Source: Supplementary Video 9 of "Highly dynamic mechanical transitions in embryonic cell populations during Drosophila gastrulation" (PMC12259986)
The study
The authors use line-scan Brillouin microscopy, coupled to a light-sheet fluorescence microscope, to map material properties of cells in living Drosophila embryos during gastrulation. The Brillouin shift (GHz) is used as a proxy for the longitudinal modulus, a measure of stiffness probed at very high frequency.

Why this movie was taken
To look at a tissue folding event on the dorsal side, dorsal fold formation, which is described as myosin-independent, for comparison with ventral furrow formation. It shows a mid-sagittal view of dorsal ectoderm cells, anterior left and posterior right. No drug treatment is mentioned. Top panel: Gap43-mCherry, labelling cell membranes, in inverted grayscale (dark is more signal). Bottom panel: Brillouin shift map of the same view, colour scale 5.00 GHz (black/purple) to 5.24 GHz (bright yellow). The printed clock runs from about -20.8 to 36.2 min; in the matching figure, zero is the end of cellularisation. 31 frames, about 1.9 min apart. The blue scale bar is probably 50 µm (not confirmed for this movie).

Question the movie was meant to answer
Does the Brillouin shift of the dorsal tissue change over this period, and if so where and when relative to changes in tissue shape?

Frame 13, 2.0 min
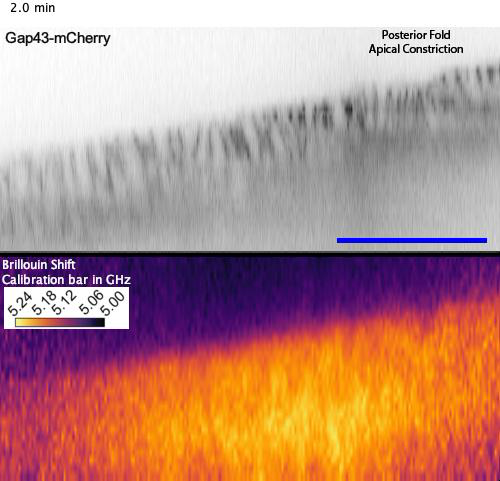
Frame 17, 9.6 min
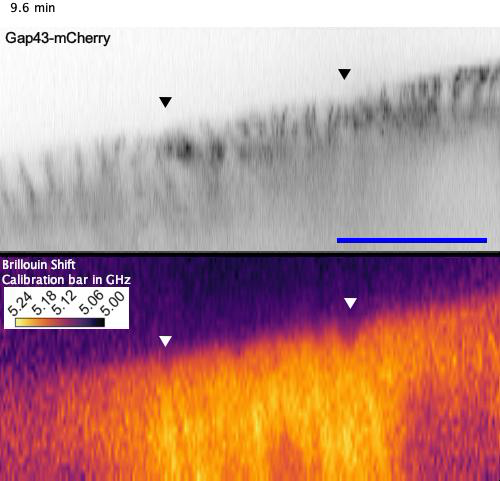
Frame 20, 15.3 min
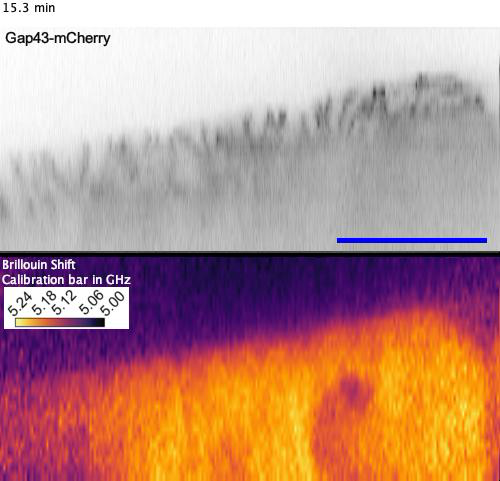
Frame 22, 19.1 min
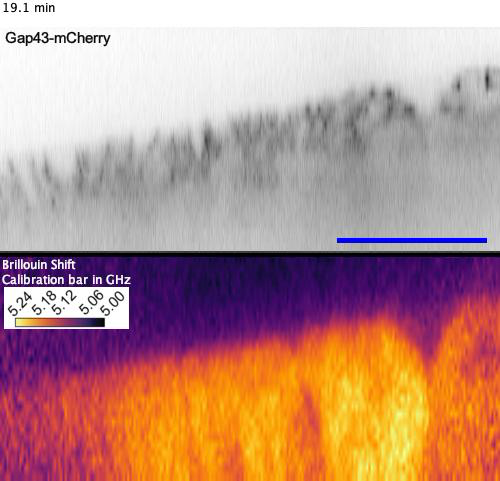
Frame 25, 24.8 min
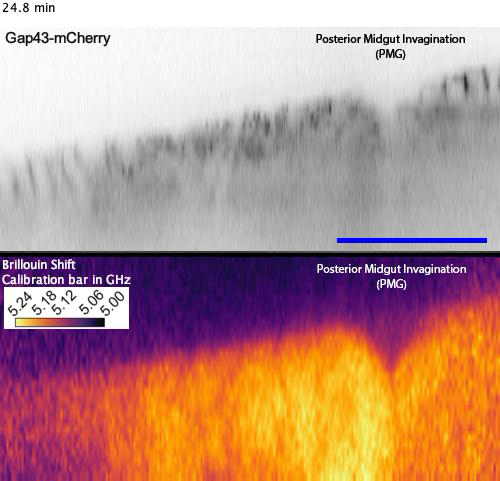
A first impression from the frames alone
A low-shift pocket with a rounded top narrows to a slit, lines up under the fold notch and vanishes. Seen: a deep low-shift zone appears behind the posterior fold, stands about 15-30 µm behind the notch at 11.5 min, has a distinct rounded, lower-shift cap at 15.3 min, then becomes a slit almost directly beneath or just behind the notch at 17.2-19.1 min and is gone by 22.9 min. Inference: upward-bulging yolk squeezed out by compaction is most likely, because the pocket opens downward and Gap43 shows no clear walls. The late alignment with the notch and the distinct cap keep open a tilted fold lumen with closed lips, or fluid trapped between cells and yolk.

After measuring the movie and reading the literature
Yolk probably pinched between two infolding tissues
In the one embryo filmed, a deep patch of low Brillouin shift, most likely yolk, lies behind the posterior dorsal fold, narrows to a slit as the gut-forming tissue moves forward, and disappears within about ten minutes.

When the back of the fly embryo folds, two transverse folds push inward and the posterior midgut primordium then moves forward. The first reader saw a low-Brillouin-shift pocket between the posterior fold and that advancing shoulder. It is there, in the single embryo available. In 6 of 6 frames from 11.5 to 21.0 min its core lies below both flanks, by 0.02-0.07 GHz against a patch noise of 0.0017 GHz. Its area falls from 554 to 11 µm² between 13.4 and 21.0 min, and it is gone at 22.9 min. It narrows from 15-20 to 6-7 µm and comes to lie nearly under the fold notch, though not smoothly at every depth. The rounded cap is real but present in only two frames.

No yolk marker, dye or 3D volume exists for this movie, so what fills the pocket is inferred. Its history suggests yolk. At 5.8-9.6 min it is a broad zone open to the bottom and right of the frame; a posterior wall appears only when high-shift tissue arrives, taking the same patch from 5.119 to 5.190 GHz over frames 17-20. Part of that zone is a standing edge gradient, already present at frame 1. In dorsal Video 6, cells read 5.154 and yolk 5.047 GHz. In Video 3, low-shift wedges of similar contrast flank the infolding mesoderm, basal to labelled cells.

Several measurements do not help. The pocket reads higher than bulk yolk in the other movies; blurring might explain this but was not tested. At 5.155 GHz it is closed below in frames 22-23, leaving only a weaker dip to the frame bottom. Gap43 signal is below both flanks in only 1 of 7 frames. The Video 3 wedges persist rather than close.

The rival of a hidden fold lumen is weakened: in 5 of 5 usable frames, shift between notch and pocket rises to about 5.17-5.18 GHz, so no open channel joins them in this plane. Midgut notch fluid reads 5.07-5.10 GHz away from its tip, below the cap, and the cap is no lower than the earlier broad zone. Closed lips, out-of-plane fluid and movement of the plane remain possible, and 'squeezed out' is unmeasured.

The paper does not discuss the pocket; Fig 3b at 26 min shows its broad stage unannotated and stops before cap and slit. The nearest known material is the paper's own low-shift yolk; the earlier method paper's midgut figure could not be viewed. The sensible verdict is probable ordinary yolk displacement at a new site. Regions drawn beneath dorsal folds may mix cells with yolk.

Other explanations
1. Tilted fold lumen with closed lips (about 7%). For: offset falls to 2 µm; rounded blind cap; closed below at 5.155 GHz in frames 22-23. Against: in 5 of 5 usable frames (19-23) shift rises from the notch to 5.17-5.18 before falling at the pocket, so no low-shift channel joins them in this plane (frame 18 starts on a drawn arrowhead and is not used). The zone is broad when the notch is only 2-4 µm deep (frames 15-16). Closed lips or an out-of-plane link are not excluded.
2. Fluid trapped between cells and yolk, in the cap only (about 5%). For: cap 0.02-0.03 GHz below the stalk in 2 frames. Against: midgut notch fluid 4-13 µm above its tip reads 5.07-5.10, below the 12 µm-wide cap (5.114-5.13); the cap is no lower than the parent zone. Partial volume could hide fluid.
3. Optical shadow, refraction or fit artefact (about 5%). For: vertical streaks occur and the right edge is low from frame 1. Against: bright tissue overlies a bounded, rounded top that changes shape. Not tested in 3D.
4. Softened cells or other (about 3%). No cell outlines there, but membrane signal at this depth is poor.
Movement out of the averaged plane may contribute to the disappearance; it was not tested and is compatible with yolk.

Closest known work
Nearest, opened: PMC12259986 (source). Videos 3 and 6 show low-shift yolk, and Video 3 low-shift wedges beside the invaginating mesoderm; Fig 3b plots the broad stage here without comment. Left as new: only the site and the closing to a slit, in one embryo.
PMC10172129 (opened in part): same group, maps furrow and posterior midgut invagination with Gap43-mCherry and reports high shift in folding cells; no yolk passage found. Its Fig 2f and Video 2 could not be viewed and may show the same zone.
PMC8675927 (opened, passages): dorsal-fold model with sagittal imaging; no yolk or Brillouin passage found.
PMC11586522 (opened, passages): models yolk as viscous fluid of conserved volume under a ventral furrow; not dorsal, no Brillouin.
PMC12527943 (opened, passages): converging-tissue compression, dorsal folds suggested as possible stress management; no such pocket in the passages read.
PMC7717907 (opened, passages): dorsal transverse folds only mentioned.

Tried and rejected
Notch-to-pocket path test for a lumen: no continuous low-shift channel in frames 19-23; frame 18 discarded because its path starts on a drawn arrowhead. Gap43 intensity as a test for a membrane-free space: inconsistent, below both flanks in 1 of 7 frames, so it does not support yolk. Automatic notch at frame 23 jumped to the midgut notch, so an extrapolated position was used. Wedge widths in Video 3 discarded because scale-bar detection failed; only GHz contrast is used. Repeated frames or display saturation: none found. Lipid-droplet Video 4: ventral, does not mark yolk cleanly. Tests the claim needs that cannot be run here: yolk marker, dextran entry, 3D volume, a second embryo.

